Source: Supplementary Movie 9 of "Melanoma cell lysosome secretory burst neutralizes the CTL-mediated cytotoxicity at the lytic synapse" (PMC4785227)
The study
The authors put human CTL clones together with target cells in culture, either melanoma cells or a conventional target, and use live imaging, flow cytometry and killing assays to examine the target cell's side of the contact, including its lysosomes and late endosomes.

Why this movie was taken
It films the conventional target, JY, an Epstein-Barr virus-transformed human B-cell line, for comparison with melanoma cells. The JY cell was pulsed with the antigenic peptide the CTL recognise and carries no dye of its own. The CTL were preloaded with CMFDA (green). Avidin-sulforhodamine (Av-SRho, 8 µg/ml, shown in pseudo colour for intensity) is in the medium; it binds serglycin proteoglycans exposed at the cell surface when granules or lysosomal vesicles fuse with it. The grey image appears to be transmitted light. Single panel, spinning-disk confocal microscope. The printed clock runs from 00:00 to 35:51, apparently min:s. Scale bar 5 µm.

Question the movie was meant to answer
Does a peptide-pulsed JY cell show any Av-SRho signal while CTL interact with it, and if so, when and where?

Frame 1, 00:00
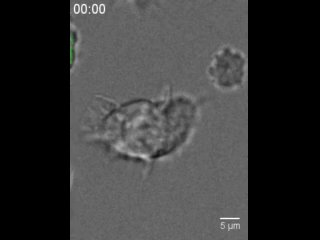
The JY cell is a peptide-presenting B cell waiting for a killer: its surface HLA class I carries the antigenic peptide, and no CTL has yet touched it. When a CTL's receptors recognise that peptide, the CTL is known to form a synapse, polarise its lytic granules and secrete perforin, granzymes and serglycin against the target. Perforin damages the target membrane, and calcium entering through the lesions can drive the target's own lysosomes to fuse with the surface as repair. Av-SRho in the medium would bind serglycin exposed by either exocytic event, so the position of any signal, in the synapse or elsewhere on JY, will matter for deciding its source.

At 00:00 the JY cell shows no Av-SRho, giving a clean baseline with no detectable exposed serglycin. It looks alive and active: it has a continuous outline, a granular interior and thin protrusions, probably actin-based, that reach several micrometres and cluster at one end. The darker lobe at the opposite end may be part of this cell or a second, overlapping undyed cell. The only CMFDA-loaded CTL is cut off by the field edge, well clear of the target. A small, knobbly, undyed cell nearby, about 9 µm across, cannot be identified from this frame.

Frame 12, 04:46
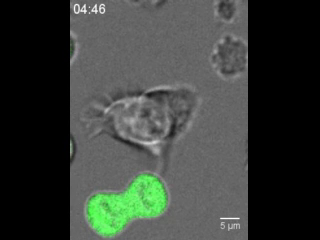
A CTL has now come up to the JY cell, but no killing response is visible: neither cell shows Av-SRho, so no serglycin exposure is detected. The CTL was absent moments earlier and probably drifted in. It appears to be dividing: two lobes of similar size, both filled with CMFDA, share a broad waist like a cleavage furrow, and each holds a dark bar lying across the long axis, as separating chromosomes would. Two CTL pressed together remain possible. If it is in mitosis, its microtubules are occupied by the spindle, which could delay granule polarisation.

The JY cell has been extending and withdrawing thin processes within minutes, before this contact, so its surface motility does not depend on CTL engagement. One process now reaches about 9 µm to the nearer CTL lobe and seems to touch it, but a synapse cannot be concluded. The darker lobe has stayed attached and changed shape with the cell body, which favours it being a spread part of JY.

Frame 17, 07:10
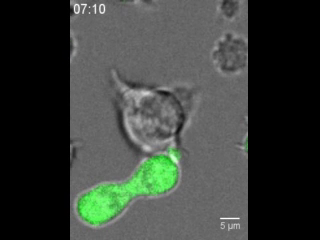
The CTL and JY cell have now come into close contact while the CTL goes on dividing. Its waist has narrowed from about 7 to 5 µm and the whole cell has lengthened from about 22 to 28 µm, with the dark chromosome-like bands still in separate lobes. This strengthens cytokinesis over two CTL pressed together: an actomyosin ring is probably tightening the furrow.

The lobe nearest JY pushes up against its base, and a new CMFDA-filled knob, about 3 µm across, sits at the contact edge. It is probably a CTL protrusion probing the target, though a polar bleb of the dividing cell would look similar. The bright streak at its base is likely a transmitted-light edge, not Av-SRho.

JY's earlier process did not hold the CTL; they separated before meeting again. JY has since withdrawn most of its far-end processes and rounded up, but its earlier motility means this need not be a response. Neither cell shows Av-SRho, so contact has not yet brought detectable serglycin exposure.

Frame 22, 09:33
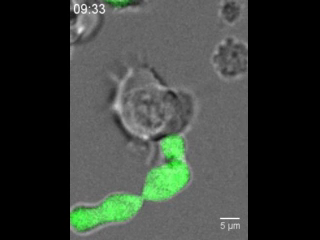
The CTL has nearly finished dividing: its furrow has closed from about 5 µm to a thin bridge, 1 µm or less across, joining two daughters. The dark chromosome-like bands are no longer distinct, consistent with chromosomes decondensing. Cytokinesis is now the clear reading, although the thin link does not show that abscission has occurred.

The daughter nearest JY has enlarged its knob into a CMFDA-filled lobe about 6 µm across, with its broad end pressed against JY. It first lengthened into a column, then rounded above a narrow neck. This growth over minutes makes a brief bleb less likely. However, the other daughter also extends a lobe at its far pole, away from JY, so polar extension may belong to the daughters' respreading, with JY contact merely stabilising one side.

JY keeps remodelling its veils and processes and shows no gross damage. With no Av-SRho at the interface or elsewhere on JY, the broader contact has produced no detectable serglycin exposure.

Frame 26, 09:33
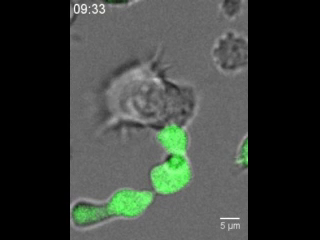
The two CTL daughters are moving beyond furrow closure towards separation: the link between them has thinned until it no longer carries visible CMFDA, leaving only a faint strand or gap. Midbody compaction could exclude cytoplasm this way, so abscission is possible but not proven. The printed clock has not advanced from 09:33, but the images fall roughly 45 s apart, so this thinning took about a minute and a half.

The daughter touching JY keeps its contact as both cells shift, and its lobe widens from about 6 to 8 µm. This favours adhesion over chance touching, although peptide recognition is not shown. A rounded, dimmer-CMFDA area at its neck could be a fold, a vacuole or part of the cell outside the focal plane; it is not evidence of granules.

JY spreads sideways and redistributes its processes, with no blebbing or collapse. Its darker lobe, where the CTL is attached, looks more granular, so a second overlapping cell remains possible. There is still no Av-SRho, hence no detectable serglycin exposure. Another CTL is entering the field, away from JY.

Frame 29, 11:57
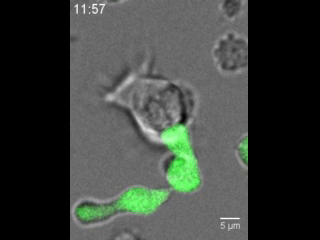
The JY cell and the attached CTL daughter now make a closer contact, still with no detectable serglycin exposure: Av-SRho is absent from the interface and the rest of JY. JY's rounded, granular body has shifted about 5 µm toward the CTL, its broad veil has drawn into a pointed process, and its flank now meets the CTL lobe. The pale patch there is probably JY's bright transmitted-light edge overlapping CMFDA. The darker lobe has shrunk to a crescent, which could reflect retraction or being covered by the moving body.

The CTL's neck has broadened, joining lobe and body into one column, as expected if cytoplasm flows toward the contact; granule position cannot be seen. As this daughter swings about 3–4 µm sideways, its sister's tapered tip follows while the sister's far pole barely moves. That suggests the midbody link still carries tension, making completed abscission less likely. JY shows no blebbing or collapse.

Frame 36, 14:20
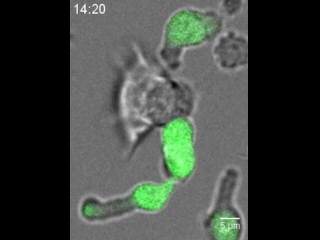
A second CTL has briefly touched JY and moved on, so contact alone does not yet hold these CTL. This newcomer pressed its CMFDA-filled body along JY's free side, then turned away, trailing a narrow, CMFDA-poor tail, probably its uropod; the tail stayed near JY's surface and has now pulled clear. In other systems, strong T-cell receptor signalling stops migration, so this looks more like scanning than a stable synapse. A third CTL with a similar tail has crawled past without engaging.

The attached daughter, by contrast, has kept its contact and lost its neck, becoming a smooth column about 16 µm long and 8 µm wide. This may be post-mitotic respreading, synapse formation or both. Its sister's tip still follows it, so the midbody link probably persists.

JY has refanned its veil and processes on the side opposite its darker lobe, without blebbing. Av-SRho remains absent at both contact sites: neither encounter has exposed detectable serglycin.

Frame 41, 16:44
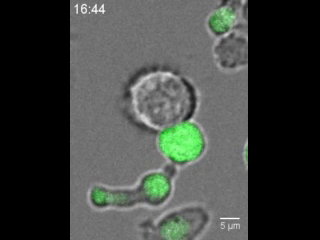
The JY cell has drawn in its surface extensions and rounded up while the CTL daughter holds on, the largest change in the target so far. Its veil first narrowed to a pointed process, then that too was lost, leaving a granular body about 16 µm across. Cortical actomyosin contraction is probably responsible. In other target cells, perforin can trigger rapid rounding, so this could be an early hit, but JY rounded partially before and then respread; no blebbing or collapse is seen. The darker lobe is now little more than a dark rim, favouring a retracted part of JY over a second cell.

The attached daughter has shortened from a column to a body about 12 by 11 µm, flattened against JY over roughly 8 µm, which suggests a synapse. CMFDA has left its sister's tip, leaving a dye-poor knob, possibly a midbody remnant or uropod; abscission remains unproven. The scanning CTL has moved away.

Av-SRho remains absent, so JY's rounding comes without detectable serglycin exposure.

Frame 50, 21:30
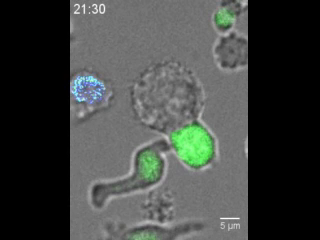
The JY cell is now losing its optical contrast while the CTL daughter stays attached, which may be the first sign of membrane damage. Between 19:07 and 21:30 its refractile edge fades to about a quarter of its strength, its interior evens out and its surface turns rough. Neighbouring cells stay crisp, so a general focus shift is unlikely. Perforin pores could be letting in ions and water and diluting the cytoplasm, but a rounded cell that flattens would fade in much the same way, and no dye reports permeability. Swelling is not secure: the bright edge moved out by about 2 µm, to some 18 µm across, mostly by 19:07, while the outer limit of the dark band around it stayed near 20–21 µm. If this is injury, it strengthens the reading of JY's rounding as an early hit.

The daughter has become angular and keeps a flattened contact of roughly 7–8 µm. Its sister's dye-poor knob has lengthened into a process reaching the daughter–JY junction, which favours a cell extension over a midbody remnant.

JY and the synapse still lack Av-SRho, so any damage comes without detectable serglycin exposure. Punctate Av-SRho marks another, CMFDA-negative cell that has just entered, apart from JY. It shows that the probe can be detected here; that cell may already be dying, but its history is unseen.

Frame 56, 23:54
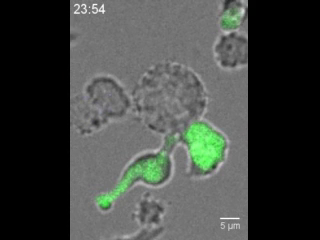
The JY cell stays round, pale and without processes, so it has not recovered from whatever made it lose contrast. Its apparent width holds at about 18–19 µm, and its edge contrast has reversed: a thin pale line now lies outside a dark one, as in the flat neighbouring cell, so flattening probably contributes. Sustained injury still fits better than another brief, reversible rounding, although permeability remains unmeasured.

The attached CTL daughter stays on JY but shifts outward, narrowing its contact to roughly 6 µm and spreading a CMFDA-poor margin at its free end, perhaps preparing to move. Its sister swings its process onto JY's base, beside the daughter, where it may be probing the target. CMFDA has returned to this process and to the long far-end tail, so their earlier dimness probably reflected thin parts outside the confocal plane, and the process is a cell extension rather than a midbody remnant.

JY and both contacts still lack Av-SRho. The neighbouring cell's signal dropped abruptly to faint specks, probably as it left the plane, so serglycin exposed on JY outside this section could be missed.

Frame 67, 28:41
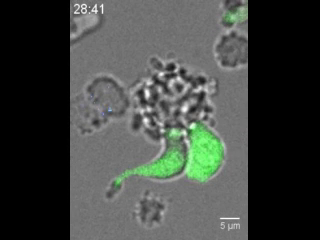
The JY cell is now blebbing violently, probably dying by apoptosis after a lethal hit. Its interior first coarsens and its surface beads up; the first blebs bulge from its free flank just before the clock turns to 28:41, and blebs of about 2–3 µm soon crowd the whole margin, changing position between views. In other cells, caspase cleavage of ROCK1 is needed for forceful contraction and blebbing [PMC8087448]; actomyosin squeezes cytoplasm out where the cortex is weak. Granzymes delivered with perforin would fit, though Fas signalling is possible. Such dynamic blebbing needs ATP, so JY has not simply lysed, and any perforin injury was probably limited or resealed.

Both CTL daughters stay on the dying target. The first has not detached, weakening the idea that it was leaving; its sister widens its foot on JY from about 3 to 5 µm and draws its body closer, too late to explain JY's earlier loss of contrast.

JY and both contacts still lack detectable Av-SRho, while the neighbouring cell keeps showing faint specks, so blebbing begins without detected serglycin exposure in this section.

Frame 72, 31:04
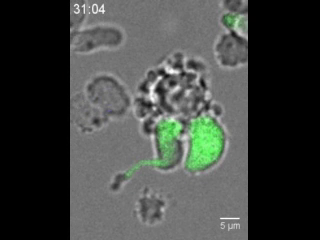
The JY cell is still in an active death phase: it keeps pushing out blebs and pulling them back rather than lysing. A curled bleb about 5 µm long beside the sister CTL shortens within a few views, and a long protrusion on the far side comes and goes, leaving blebs crowded around a core of about 14 µm. Retraction probably means actomyosin is reassembling under the bleb membrane, so JY still has ATP, which fits apoptosis with no sign yet of secondary necrosis.

Both CTL daughters tighten their hold. The sister shifts cytoplasm from its rear into its foot, which fills with CMFDA and widens from nearly 6 to about 7 µm as its tail thins. The first daughter replaces its pointed tip with a broad front of similar width. In other systems, target caspase activity helps CTL detach; that has not happened here.

JY and both contacts still lack Av-SRho, so sustained blebbing comes without detected serglycin exposure in this section. The neighbouring cell's specks flicker and fade, as before.

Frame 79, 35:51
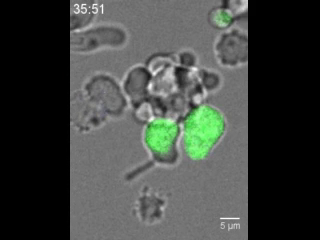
The JY cell reaches the movie's end still dying as a coherent body, but its blebs have changed from a crowded fringe into fewer, larger, smoother ones. The largest is now about 6 by 9 µm, around a core still near 14 µm. Neighbouring blebs have probably merged, or weakening actomyosin no longer pulls them back. This is consistent with late apoptosis, with no obvious bursting.

Both CTL daughters stay attached. The sister rounds its CMFDA-filled front to about 9 µm wide against JY and shortens its tail; its dye-poor rear may partly lie outside the confocal plane. The first daughter pushes about 3 µm along JY's flank.

Bright patches at both contacts came and went, probably light refracted by blebs, not Av-SRho. So this JY cell shows no Av-SRho from first contact through blebbing, while the neighbour's brief speck again shows the probe detectable. The synapse lacks signal too, so restricted probe access, or brief or out-of-plane serglycin exposure, remains possible; the result does not exclude lysosome or granule exocytosis.

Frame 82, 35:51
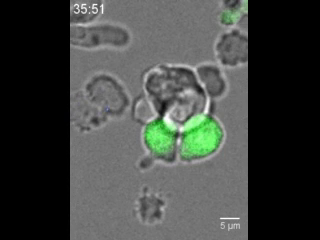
The dying JY cell is still remodelling its surface. Its largest bleb, beside the CMFDA-negative neighbour, folds back and disappears as a separate lobe, and several small ones merge into a smoother outline about 16 µm across. Two big blebs remain, the one on the far side having enlarged. Retraction or fusion into the body would both fit, so actomyosin may still be able to pull blebs back. JY keeps its granular contents and shows no bursting, so lysis is not evident.

Both CTL daughters flatten more closely against JY. The first shortens slightly, from about 14 to 13 µm, while the sister's tail shrinks from about 8 to 3–4 µm. The sister is probably drawing its rear toward the contact, and the first may be doing the same, so the dying target has not yet released them.

Bright bands at both contacts join JY's refractile edge, so they are probably transmitted light rather than Av-SRho. JY still shows no clear signal, whereas the neighbour keeps a faint speck.

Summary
CTL recognise peptide on a target's HLA class I and are known to kill by secreting perforin and granzymes into a synapse; repair or granule exocytosis could expose serglycin to Av-SRho. Here JY began motile, with active processes (00:00). A CTL that was probably dividing arrived (04:46) and pressed against JY (07:10). By 09:33 its furrow had closed to a thin bridge, and one daughter kept hold of JY. Another CTL touched JY and left (by 14:20). JY withdrew its processes and rounded (16:44), then lost its refractile edge and stayed pale (21:30–23:54). Perforin injury could explain this, but so could flattening: its apparent width rose only from about 16 to 18 µm while its optical edge changed, so swelling is uncertain, and permeability was not measured. The sister's process reached the junction at 21:30 and JY's base by 23:54, after this change had begun. By 28:41 JY blebbed vigorously, as in apoptosis, with both daughters attached. By 35:51 the blebs were fewer and larger, JY had not obviously lysed, and both CTL still held on. Granule release itself was never seen.

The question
No Av-SRho signal was detected on JY at any stage, so there is no time or place to report: not at first contact (07:10, 09:33), rounding (16:44), loss of contrast (21:30–23:54), blebbing (28:41) or the end (35:51). Bright bands at the contacts late on join JY's refractile edge and are probably transmitted light. A CMFDA-negative neighbour, strongly speckled as it entered (21:30) and faintly afterwards, shows that the probe can be detected. The study's other movies support the contrast: a second JY cell also blebs under a CTL with only scattered specks (Supplementary Movie 10), whereas a pulsed D10 melanoma cell gains strong Av-SRho over its surface and beside the CTL within about 8 min (Supplementary Movie 6). The answer is clear for this cell in this section. The synapse also stayed dark, so restricted access, or brief, weak or out-of-plane exposure, cannot be excluded, nor can exocytosis of vesicles lacking serglycin.

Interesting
First, a CTL just finishing cytokinesis apparently engaged and killed: its daughter held JY from 09:33, and blebbing was evident by 28:41. Lytic function may return quickly after mitosis. In human CTL, lytic granules are shared unevenly between some sister cells, and the amount inherited sets killing capacity [PMC7867409], so the two daughters here may not be equally armed. Division is fairly certain; killing by this daughter is likely, but earlier unseen hits are possible. Labelled tubulin and granules, with a calcium or propidium iodide reporter in JY, would test it.

Second, JY rounded and lost contrast before blebbing, which could separate perforin injury from caspase-driven contraction. The order is clear, the cause only a guess. In the study's propidium iodide movie, another JY cell fills with dye some minutes after CTL contact (Supplementary Movie 1), so early injury is plausible. Propidium iodide pulses, z-stacks for cell volume, a caspase reporter, and perforin-deficient CTL or ROCK inhibition would separate the steps.

Third, both sisters stayed on the blebbing target and flattened against it by 35:51. Detachment may lag behind early apoptosis, or the sister may be drawn in by the dying cell or her sibling. Persistence is certain to the movie's end; the reason is speculative. Longer imaging, caspase inhibition in JY and targets without peptide would help.

